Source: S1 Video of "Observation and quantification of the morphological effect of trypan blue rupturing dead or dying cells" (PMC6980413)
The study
The authors use image cytometers to film and photograph cells while viability dyes reach them, and compare trypan blue with propidium iodide. Trypan blue is a blue dye that is kept out by intact membranes and enters cells whose membranes are compromised.

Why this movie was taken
It records staining in real time instead of after mixing. Jurkat cells (human T lymphocyte line), kept at 4°C for 1 day so that some die naturally, fill a counting chamber with one hole taped shut. About 10 µl of 0.4% trypan blue is placed on the open hole and diffuses in. Colour bright field, Cellometer AutoT4, 4X objective; no fluorescent marker. One panel, with a pink-red circle marking one position and an enlarged view of it on the right. The printed clock runs from 00:00:00 to 00:01:32; the movie is sped up about threefold (about 30 s of playback for 90 s). No scale bar.

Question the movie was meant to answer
Does the appearance of the cells change when trypan blue reaches them, and if so how, when and in which cells?

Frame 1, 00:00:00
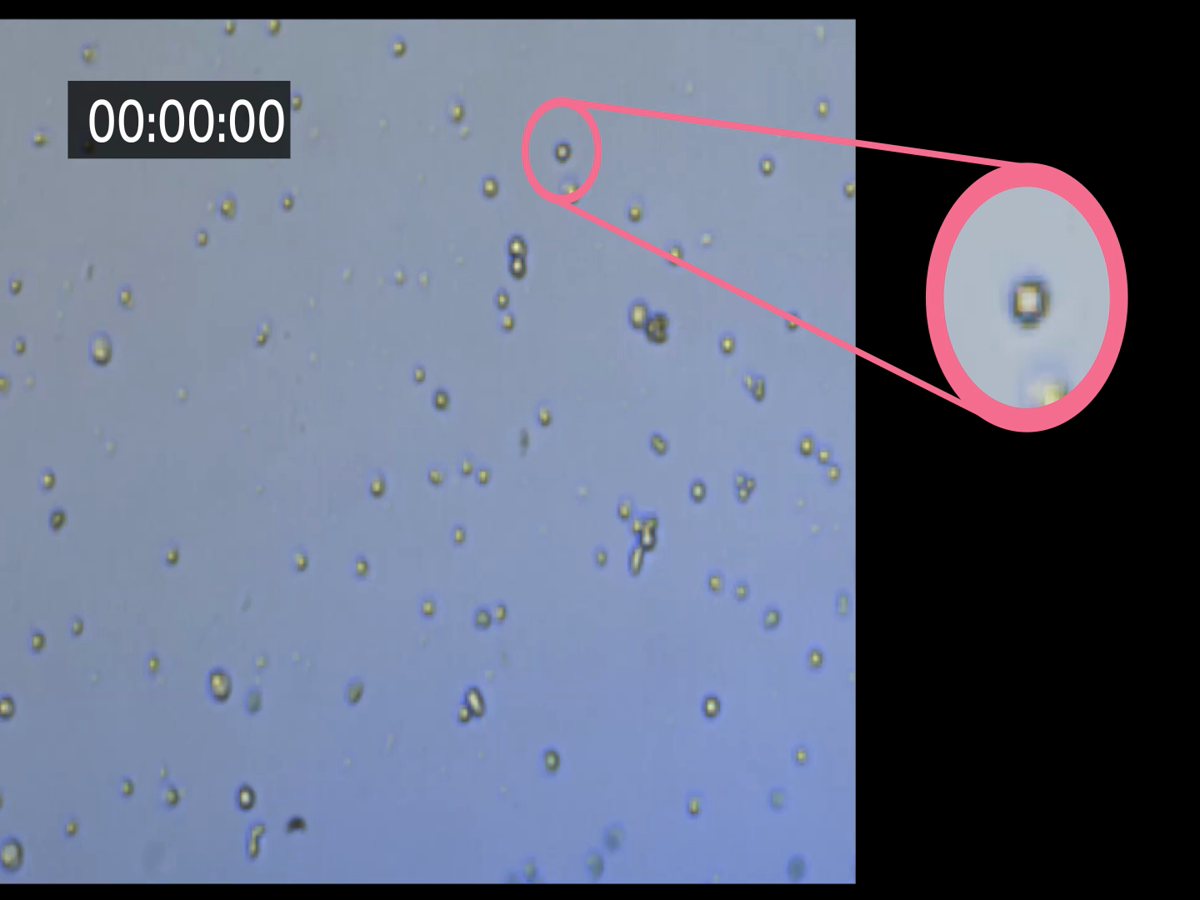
These are Jurkat T cells suspended in a thin chamber, each a round lymphocyte whose protein-rich cytoplasm and nucleus bend light enough to give a bright centre and dark rim. An intact plasma membrane excludes trypan blue, a large, highly charged anionic dye. Once the membrane is breached, the dye can enter and bind intracellular proteins. A day at 4°C slows the ion pumps and stresses the membrane, so some cells have probably become leaky. The experiment lets dye reach cells by diffusion, testing what each membrane state does to a cell's appearance on contact.

Dye appears to be entering already: the medium is more strongly tinted toward one edge of the field, though uneven illumination could contribute. Most cells, including the circled one, are still compact and refractile. That does not yet show they are alive, because a leaky cell that has met little dye might look the same. In the most tinted region, a few cells are pale, diffuse and dye-coloured, without bright centres, and are probably early-stained dead cells. A single frame cannot exclude cells that were already ghosts or lie out of focus. Neighbouring refractile cells in similarly tinted medium are candidates for intact membranes. Larger bodies and clusters may be aggregates or swollen cells.

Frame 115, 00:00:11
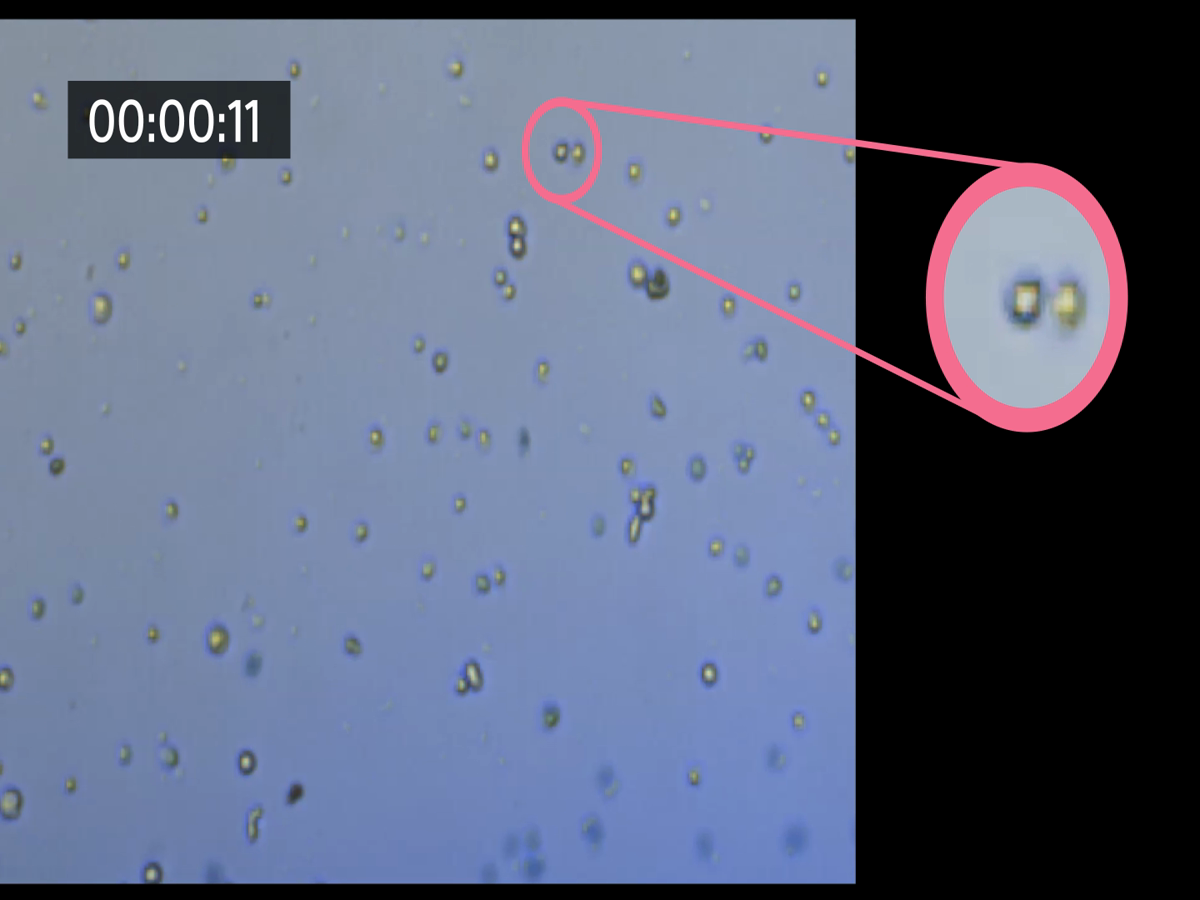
Some Jurkat cells are now losing their compact, refractile look while the dye-bearing medium moves past, which fits trypan blue entering through membranes that were already leaky. One cell beside a small three-cell group still had a bright centre at about 3 s, dulled from about 5 s and is now pale, soft-edged and dye-tinted. A second cell further toward the dye side fades similarly, yet its close neighbour stays bright, so membrane state, rather than focus or dye arrival alone, probably decides their fates.

Near the dye edge, cells that were already pale do more than fade. By 6–11 s several have separated into a soft dye-dense mass and a thin refractile crescent or fragment on one side. That asymmetry suggests stained contents bulging or escaping through a local breach and leaving part of the old cell body behind; even swelling or defocus would not readily produce it.

Most cells drift together away from the dye side, but the circled cell stays put and remains refractile, probably stuck to the chamber surface as a neighbour is carried alongside it. Dye delivery therefore involves flow as well as diffusion.

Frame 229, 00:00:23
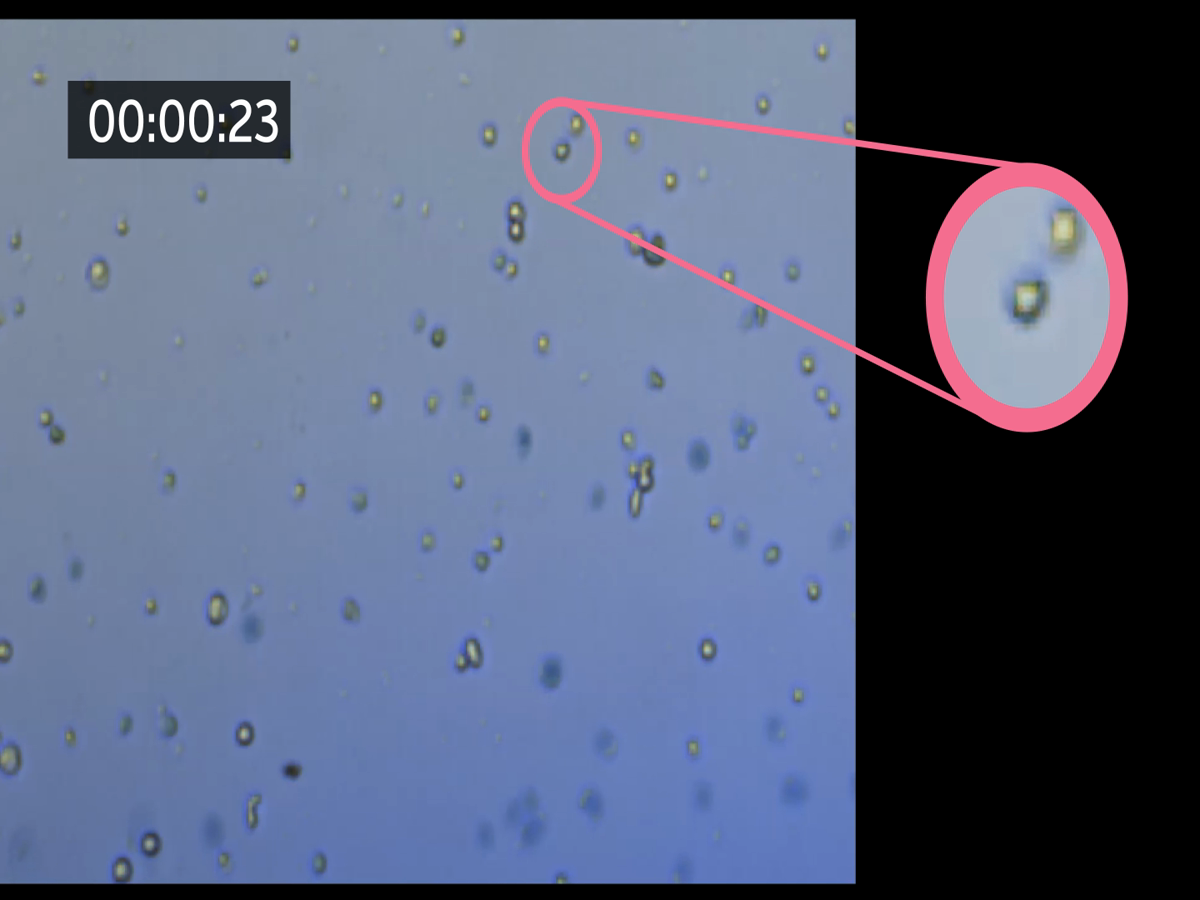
Trypan blue is now accumulating inside leaky Jurkat cells, and they enlarge as they stain. The cell beside the three-cell group, already pale at 11 s, deepens steadily into a broader, dye-dark oval with no bright centre. Defocus alone should spread a cell's absorption thinner, so darkening together with broadening favours real dye binding to intracellular proteins. The second early responder, nearer the dye side, takes a different course: its stained material collects to one side of a small refractile remnant, as if contents were leaving through a local breach rather than the whole cell swelling evenly.

The response is also reaching cells farther from the dye source: several there, bright at 11 s, have dulled or turned pale, as expected if dye dose sets the timing. Many cells drifting among them stay compact and bright, so tinted medium alone does not cause the change; intact membranes probably still exclude the dye.

The circled cell stays anchored while its bright neighbour drifts past. Some dye has reached it, since the medium there has darkened by nearly a tenth, and its centre has dimmed slightly relative to that medium while the neighbour's has not. Its membrane test may be just beginning.

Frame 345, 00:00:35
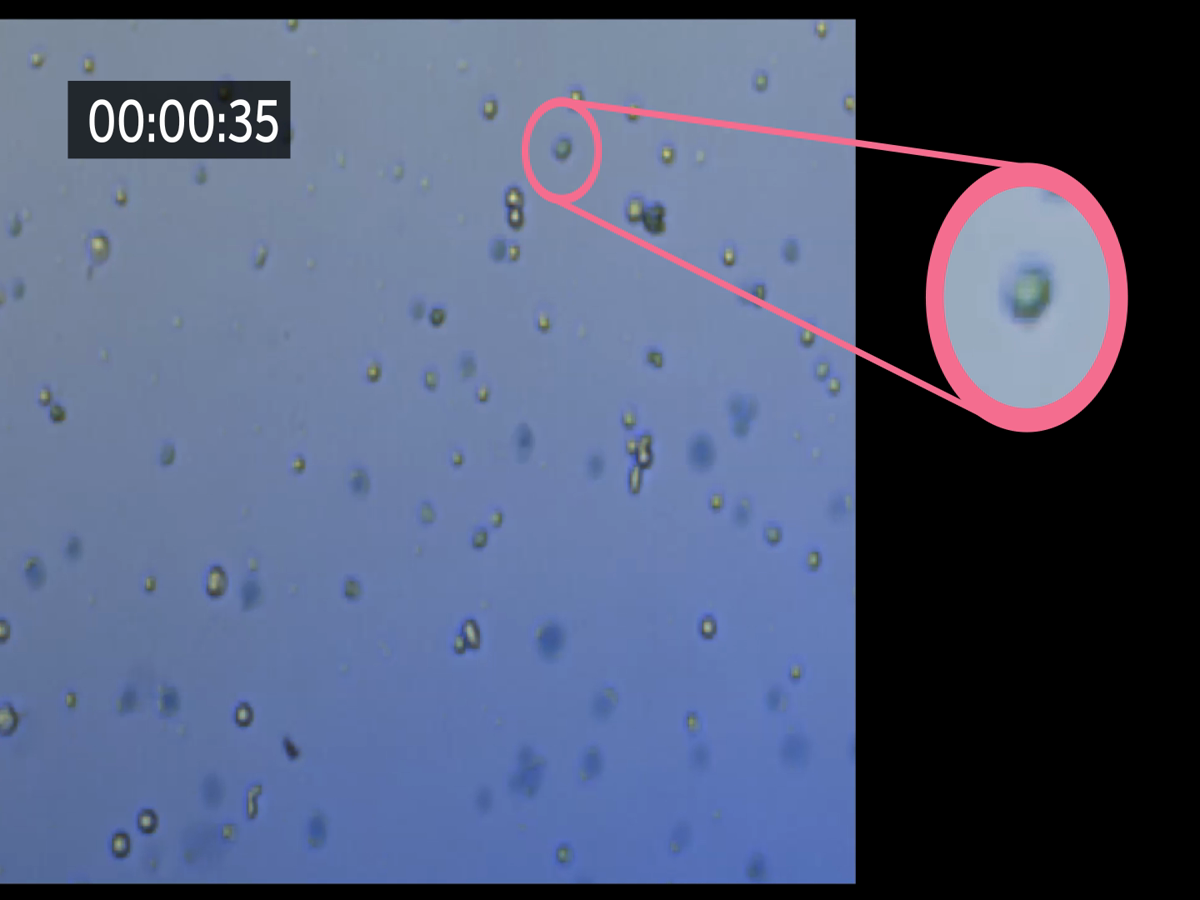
The circled Jurkat cell is now failing its membrane test. Its bright centre dulls clearly from about 25–27 s, and by 35 s the cell is softer and dye-tinted, with only a dimmed remnant of the bright centre. The medium there is still only lightly tinted, so the cell probably concentrates trypan blue by binding it to intracellular proteins, while water entry or leaking contents lower its refractive contrast. Its drifting neighbour still looks bright as it leaves the circle, so dye arrival alone does not explain the change. Whether the membrane was already leaky or gave way on contact cannot be told here.

Other cells far from the dye source dull too. The three-cell group broadens into a dye-filled mass whose members blur together, consistent with swelling or spreading contents. Many cells in much stronger dye stay compact and refractile, consistent with intact membranes.

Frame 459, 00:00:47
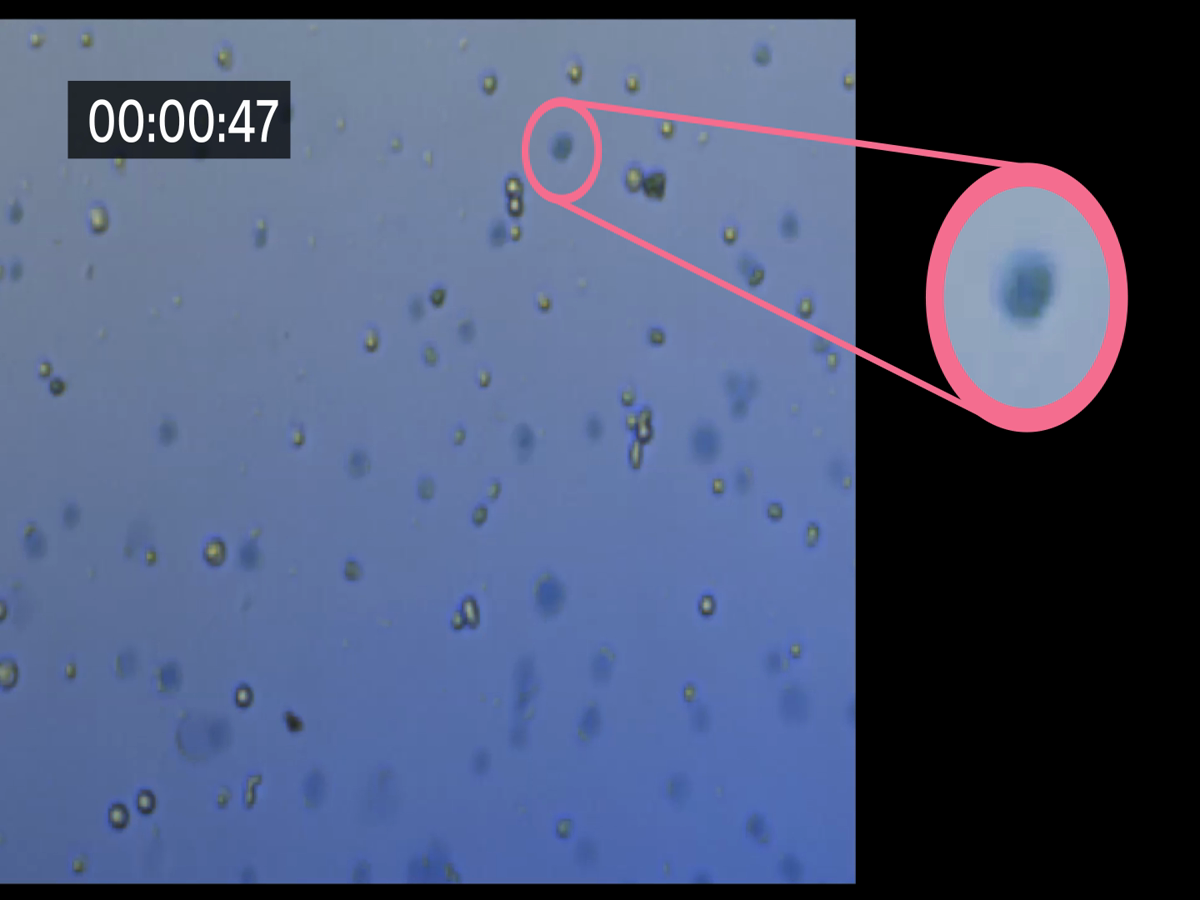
The circled Jurkat cell now goes from dulled to fully stained, as trypan blue continues to build up behind a membrane that no longer excludes it. A remnant of its bright centre persists to about 39 s. By 43–47 s the cell is a dye-dark, slightly broader body, clearly darker than the medium. Dye merely equilibrating with that medium would not make it so dark, which favours retention by binding to intracellular proteins. From first clear dulling, the change takes roughly 20 s, probably set by both dye arrival and leak rate. The broadening suggests modest swelling or spreading contents.

A dulled cell toward the opposite side of the field follows, losing its remaining bright core and becoming a diffuse stained disc. Just dyeward of the circled cell, a stained cell lies beside a compact, bright one. Such neighbours share nearly the same dye, so membrane integrity remains the best explanation for their different fates.

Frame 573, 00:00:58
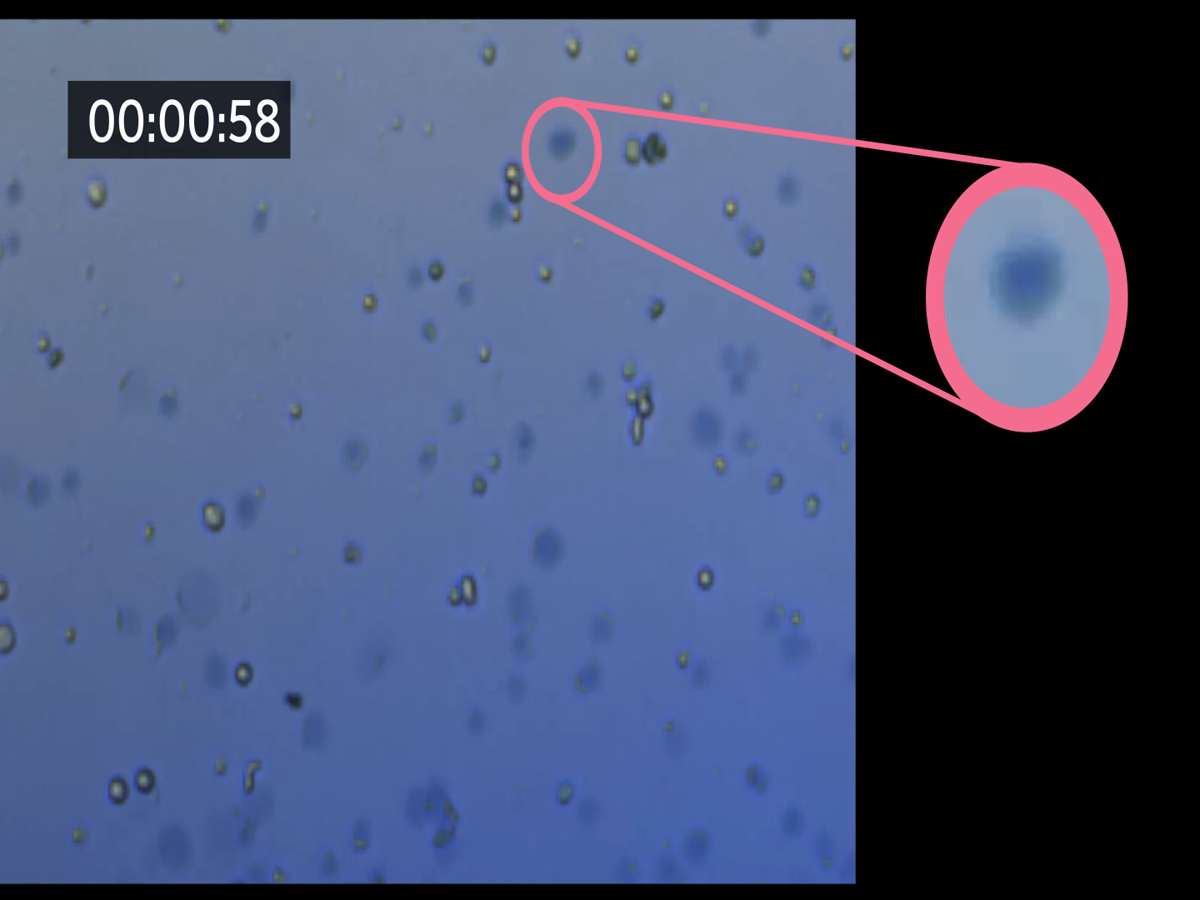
The circled Jurkat cell now spreads as it finishes staining. The last refractile patches inside it fade by about 53 s, and its core is darkest at about 50 s, yet the stained area and its total absorbance keep rising to 58 s. Dye is therefore probably still entering while the dye-bound contents move outward. By 58 s the cell is a clearly broader, smoother disc, densest in the middle and grading into a pale fringe. Simple swelling inside an intact envelope might keep a sharper rim, so this soft edge favours spread of dye-bound protein through a ruptured membrane, though focus could contribute. It still barely moves while the adjacent pair drifts past.

A pale cell nearer the middle supports rupture more directly: by 54–58 s it has sorted into a dye-dense mass and a refractile remnant at one pole, an asymmetry that even swelling would not readily give. A small cell beside it repeats the early phase, bright until about 51 s, dulled at 53–55 s and pale and tinted by 56–58 s, while nearby cells stay compact and bright. This late responder may have met enough dye only now, or leaked more slowly. Refractile cells persist even in the strongest dye, so membrane integrity still best separates the two groups.

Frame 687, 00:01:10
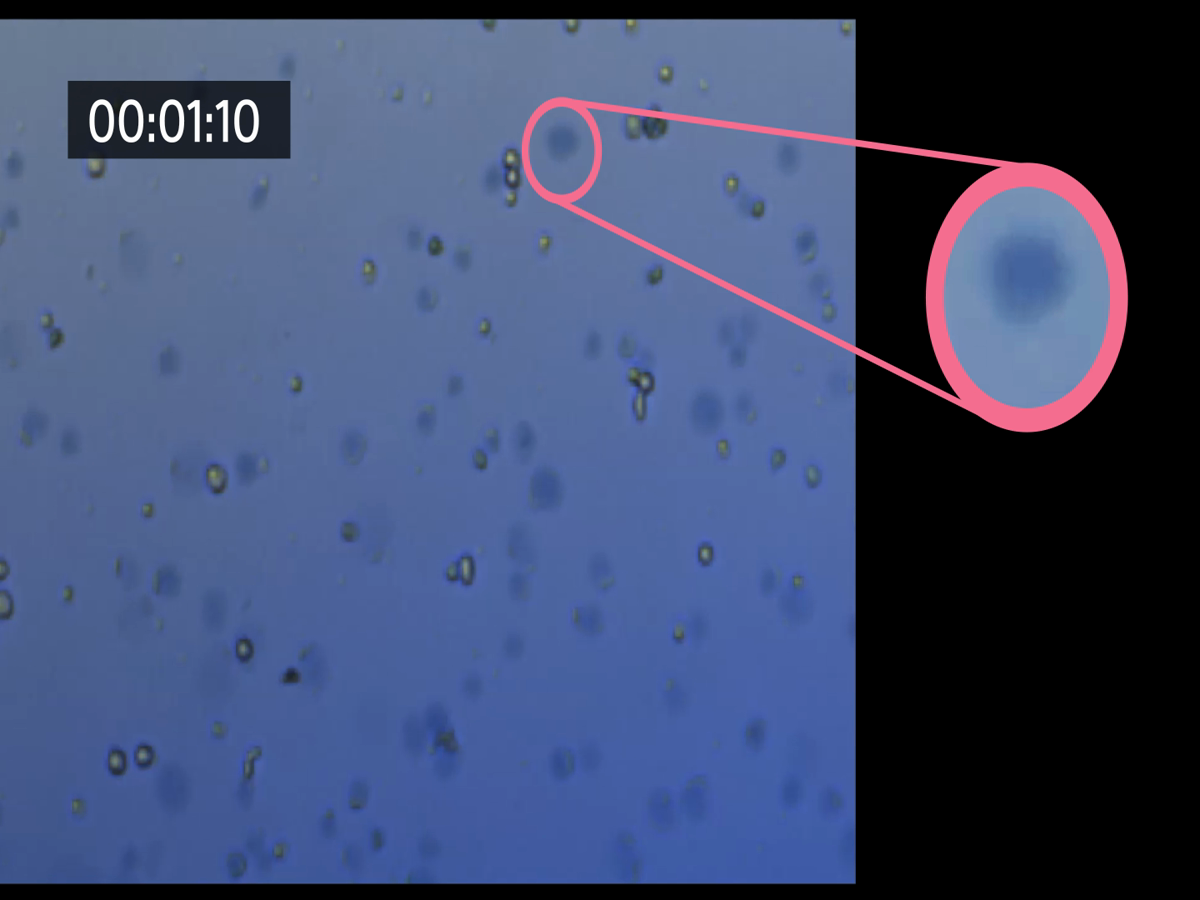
New dye entry continues in leaky Jurkat cells, while those stained earlier mostly spread. The circled cell stays anchored and broadens slightly, its margin growing fainter around a dense middle without clear further darkening. Dye uptake has probably slowed, and loosened, dye-bound contents may be spreading through the failed envelope. Ongoing swelling or a focus shift remains possible, and the darkening medium also lowers the cell's contrast.

A cell beside the cluster of bright cells shows the early phase again. Its bright centre fades by about 64–66 s, and it is a pale, tinted body by 70 s, while the cluster next to it stays refractile. Another bright cell well away from the dye source is also tinted by 70 s, and the small cell that dulled earlier becomes a more diffuse disc.

These late conversions could reflect slower leaks or membranes that failed only recently. Many cells remain compact and bright in strong dye, so exposure alone still does not trigger the change.

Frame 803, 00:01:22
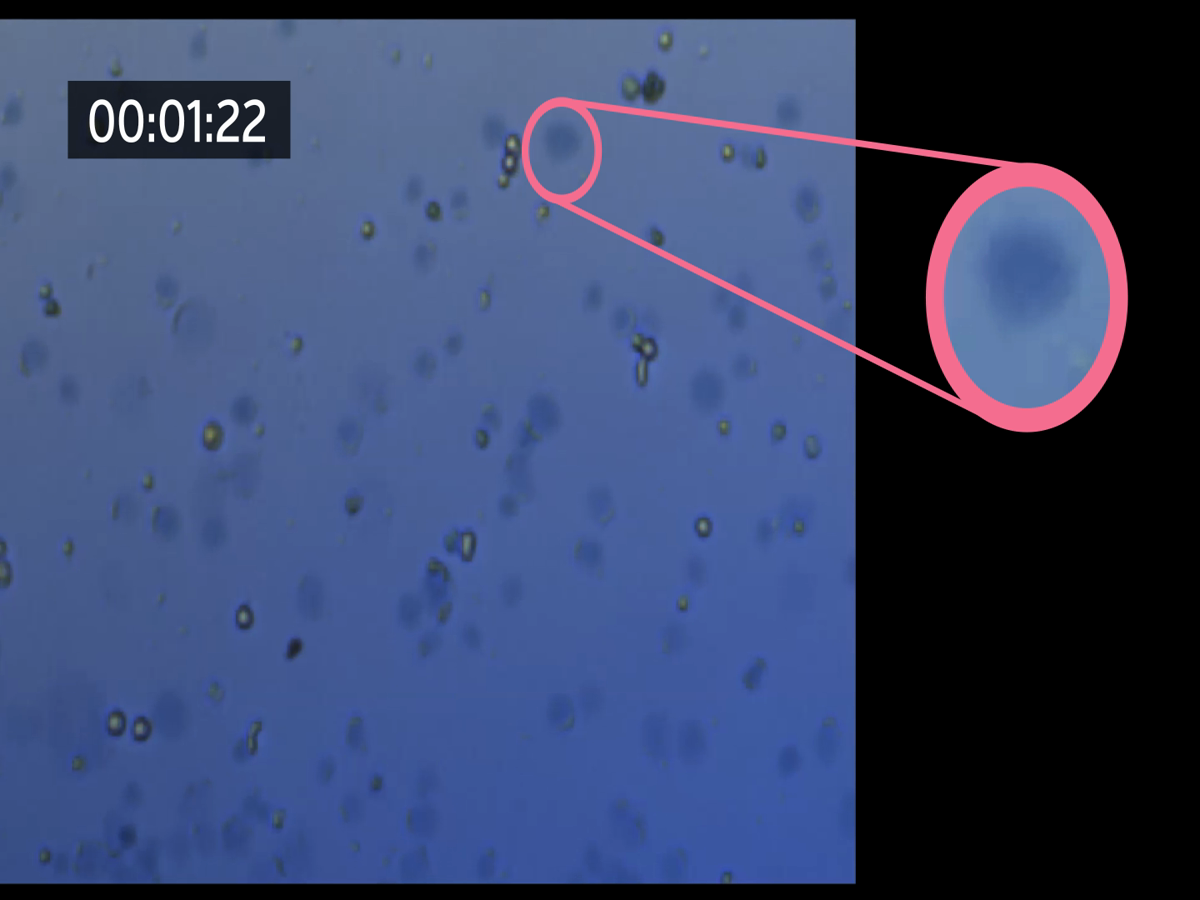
Most of the leaky Jurkat cells are now past the uptake stage, their dye-bound contents loosening and thinning rather than taking in much more trypan blue. The circled cell stays anchored and broadens slightly into an uneven, softer-edged disc. Its contrast falls because its core does not darken while the surrounding medium does. That fits binding near its limit together with protein spreading through the failed envelope, though defocus could add to the softness.

Uptake has not stopped everywhere. A small cell touching a bright elongated one gradually loses its bright centre from about 73 s and is pale and tinted by 82 s, while its partner stays refractile. Such a slow, late change suggests a small leak, or a membrane that failed recently.

A large, pale body with a faint rim drifts through the less tinted side, probably a swollen ghost that has lost much of its protein and so holds little dye. A stained cluster, with refractile crescents beside its dye-dense masses, travels several times farther than its neighbours and stretches as it goes, suggesting faster flow at its depth and weak links between its cells.

A pair of bright cells and several single cells remain compact and refractile in strong dye, so their membranes probably still exclude it after more than a minute of the recording.

